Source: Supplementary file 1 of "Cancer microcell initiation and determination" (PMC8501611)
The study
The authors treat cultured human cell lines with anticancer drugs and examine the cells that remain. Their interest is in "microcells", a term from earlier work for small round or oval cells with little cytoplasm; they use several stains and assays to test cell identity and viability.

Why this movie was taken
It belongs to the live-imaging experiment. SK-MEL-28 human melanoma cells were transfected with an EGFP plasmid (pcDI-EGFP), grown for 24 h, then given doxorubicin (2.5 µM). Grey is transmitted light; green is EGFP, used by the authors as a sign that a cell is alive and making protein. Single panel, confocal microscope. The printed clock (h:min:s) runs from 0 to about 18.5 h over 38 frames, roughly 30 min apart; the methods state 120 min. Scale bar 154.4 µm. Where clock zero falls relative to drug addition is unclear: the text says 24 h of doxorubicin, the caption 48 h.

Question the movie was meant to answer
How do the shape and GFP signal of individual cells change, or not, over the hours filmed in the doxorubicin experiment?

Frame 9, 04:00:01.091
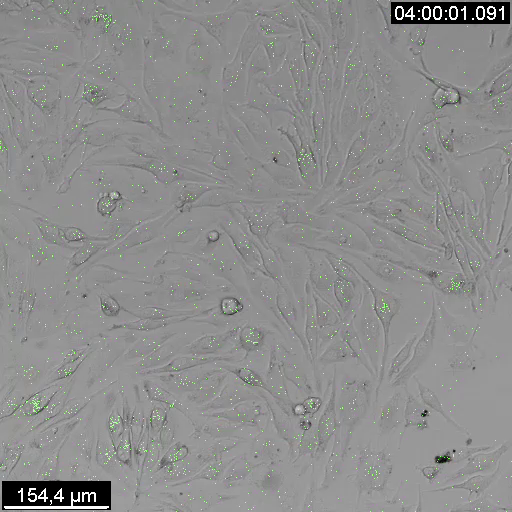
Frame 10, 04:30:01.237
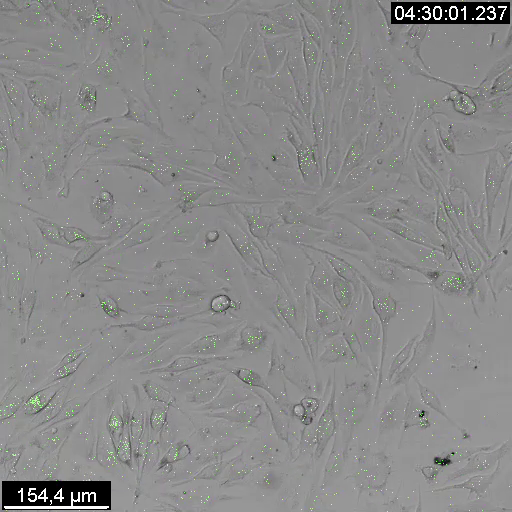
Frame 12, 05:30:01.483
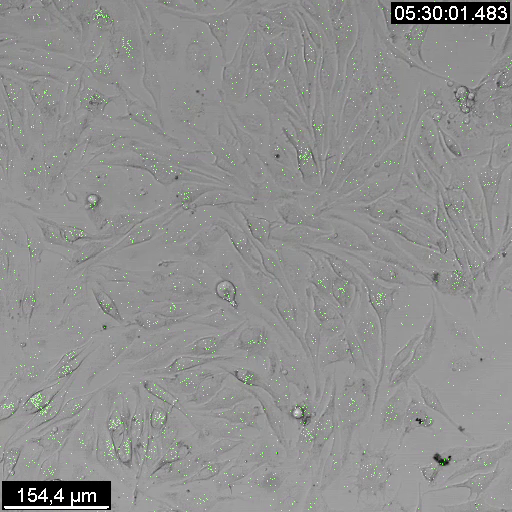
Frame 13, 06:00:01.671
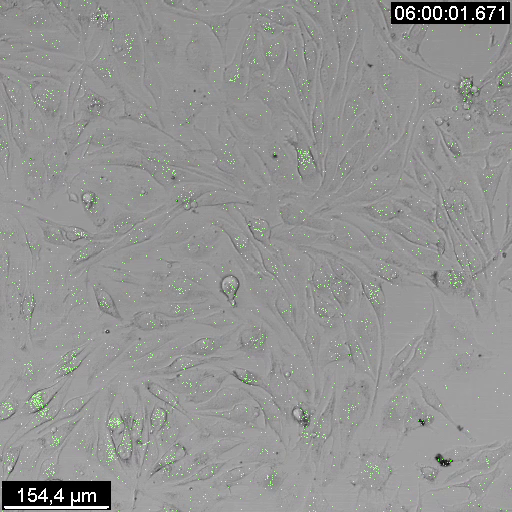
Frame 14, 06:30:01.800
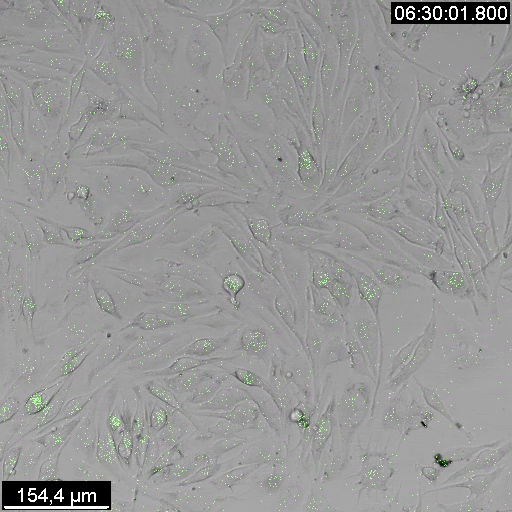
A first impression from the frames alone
Signal stays with the flat or granular part while large refractile spheres and blebs of the same cell stay signal-poor. Seen: several contracting cells separate into a smooth refractile sphere with few signal points and a lower, granular part where the points cluster. The lower-centre pair and the upper-left sphere swinging around its signal-dense patch show this best. Known: soluble EGFP is small enough to fill blebs and rounded cytoplasm, whereas organelle- or DNA-bound material is often excluded from blebs. Inference: at least part of the signal may be bound to organelles or nuclei (trapped doxorubicin or autofluorescent granules) rather than free EGFP. Caution: a tall sphere may sit out of the confocal plane, and some pairs may be two different cells.

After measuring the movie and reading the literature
Some clear cell bulges briefly lack green signal
In drug-treated melanoma cells a few smooth bright bulges carry clearly less green signal than the rest of the same cell, mostly for a single half-hour frame, but many rounded cells are filled, so there is no general rule and no evidence here that the signal is bound to organelles.

The first reader saw cells separate into a smooth bright sphere with little green and a granular part holding the green, and asked whether the signal is bound to organelles. The decisive tests (z-stack, photobleaching, spectral unmixing, a second soluble dye) cannot be run on this file, so the cause remains untested.

The observation holds only in part. In 30 pair-frames from 10 cells the sphere or lobe was poorer in 14, richer in 14, and 2 had no points. Two situations differ. Where a whole cell has balled up beside a stump or tail, the ball was richer in 11 of 18 comparisons, including the upper-left cell at f32-34 and the left-of-centre ball at f27, both named as examples. Against this reading, the ball was poorer in 7 of 18, among them f29, the centre cell at f15, a second left cell at f37 and the lower-centre pair.

Where a cell pushes out a smooth clear lobe, the lobe was poorer in 7 of 12 lobe-frames and richer in 3. Three lobes in three cells are poor by both ways of counting: the upper-left arm at f35 (1.9 against 16.3%), a far-left lobe at f37 (3.1 against 24.6%) and a bottom-left arm at f35 (2.8 against 19.1%). The first two survive correction for twelve comparisons. Upper-left f36 fails the second count. The lower-centre pair is weakly poorer over f8-11 (2/263 against 13/357, p=0.03); the dark granular body under it was present from f1 and is not part of that cell's split.

The source figure cuts both ways. Fig. 4 at 8 h, which matches frame 9, shows three cells with a white lobe beside a green part. At 20 h, matching frame 33, the upper-left ball is green and its stump grey. The text discusses neither.

My preferred cause, by inference, is a tall lobe leaving the single optical section, with very few photons. The whole upper-left cell lost more than half its points on rounding at f31 and regained them half an hour later, by both counts. Against it, arm and foot at f35 have similar grey level. A truly signal-poor bleb is not excluded, and would not by itself show binding to organelles.

The nearest paper opened uses EGFP alone as a volume marker in large melanoma blebs. What is left as new is small: a few clear lobes here read signal-poor for unknown reasons. The identity of the dye stays open.

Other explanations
1. Clear blebs truly poor in signal because it is held in granules or nucleus: about 0.15. For: the three lobes above, lower-centre f8-11, Fig. 4 at 8 h. Against: spheres richer in 11 of 18 pairs, 3 lobes richer than their cell, diffuse fill of the frame-33 sphere in Fig. 4.
2. Clear blebs poor for another reason (dilute or watery bleb, any fluorophore): about 0.15; same evidence, not separable from 1 here.
3. Counting/compression chance: about 0.1 overall; explains f36 and possibly lower-centre, not upper-left f35 or far-left f37.
4. Two cells or debris: applies to lower-centre f12-15. Upper-left f36-38 could be two daughters (about 0.4; elongated at f35, two signal-bearing patches after; no nuclear marker).
Dye identity (EGFP, doxorubicin, autofluorescence) cannot be told from one 510 nm channel.

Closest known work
Nearest: PMC8253594 (opened by passages): melanoma A375 cells form one large stable bleb; EGFP alone is used there as a volume marker. Same: melanoma, large blebs, EGFP. Differs: confinement, no doxorubicin, no lobe-versus-body signal ratio in what I read.
PMC7817837 (passages): bleb/cell-body ratios with RFP as control; Mena, VASP and PIP5K gamma enriched in expanding blebs. Same kind of comparison; DLD1 cells, small blebs, opposite sign.
PMC10778383 (passages): vimentin distribution controls blebbing; related only.
PMC10329692 (abstract only): recovery from blebbing.
Left as new: only that a few large clear lobes here read signal-poor, cause unknown. Searches for doxorubicin in the GFP channel found no matching test.

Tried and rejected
My first draft said that the signal mostly stays with the ball and that Fig. 4 settles the matter. Both were too strong: the full count is 14 poorer, 14 richer, 2 empty, and the 8 h panel supports the finding.
All-bright-dot counting gave false points in small refractile spheres; replaced by colour counts, with dots as a second check. Colour counts can under-read bright areas (f36). Raw time courses not used because frame totals fluctuate (866, 496, 858 at f9-11) and points rise in cell-poor areas too, from 0 to about 1.6-1.8%. ROI jitter kept the direction at f32-35, but at centre f12 sphere<patch in 14% of draws and at upper-left f37 in 9%. ROIs were not blinded.

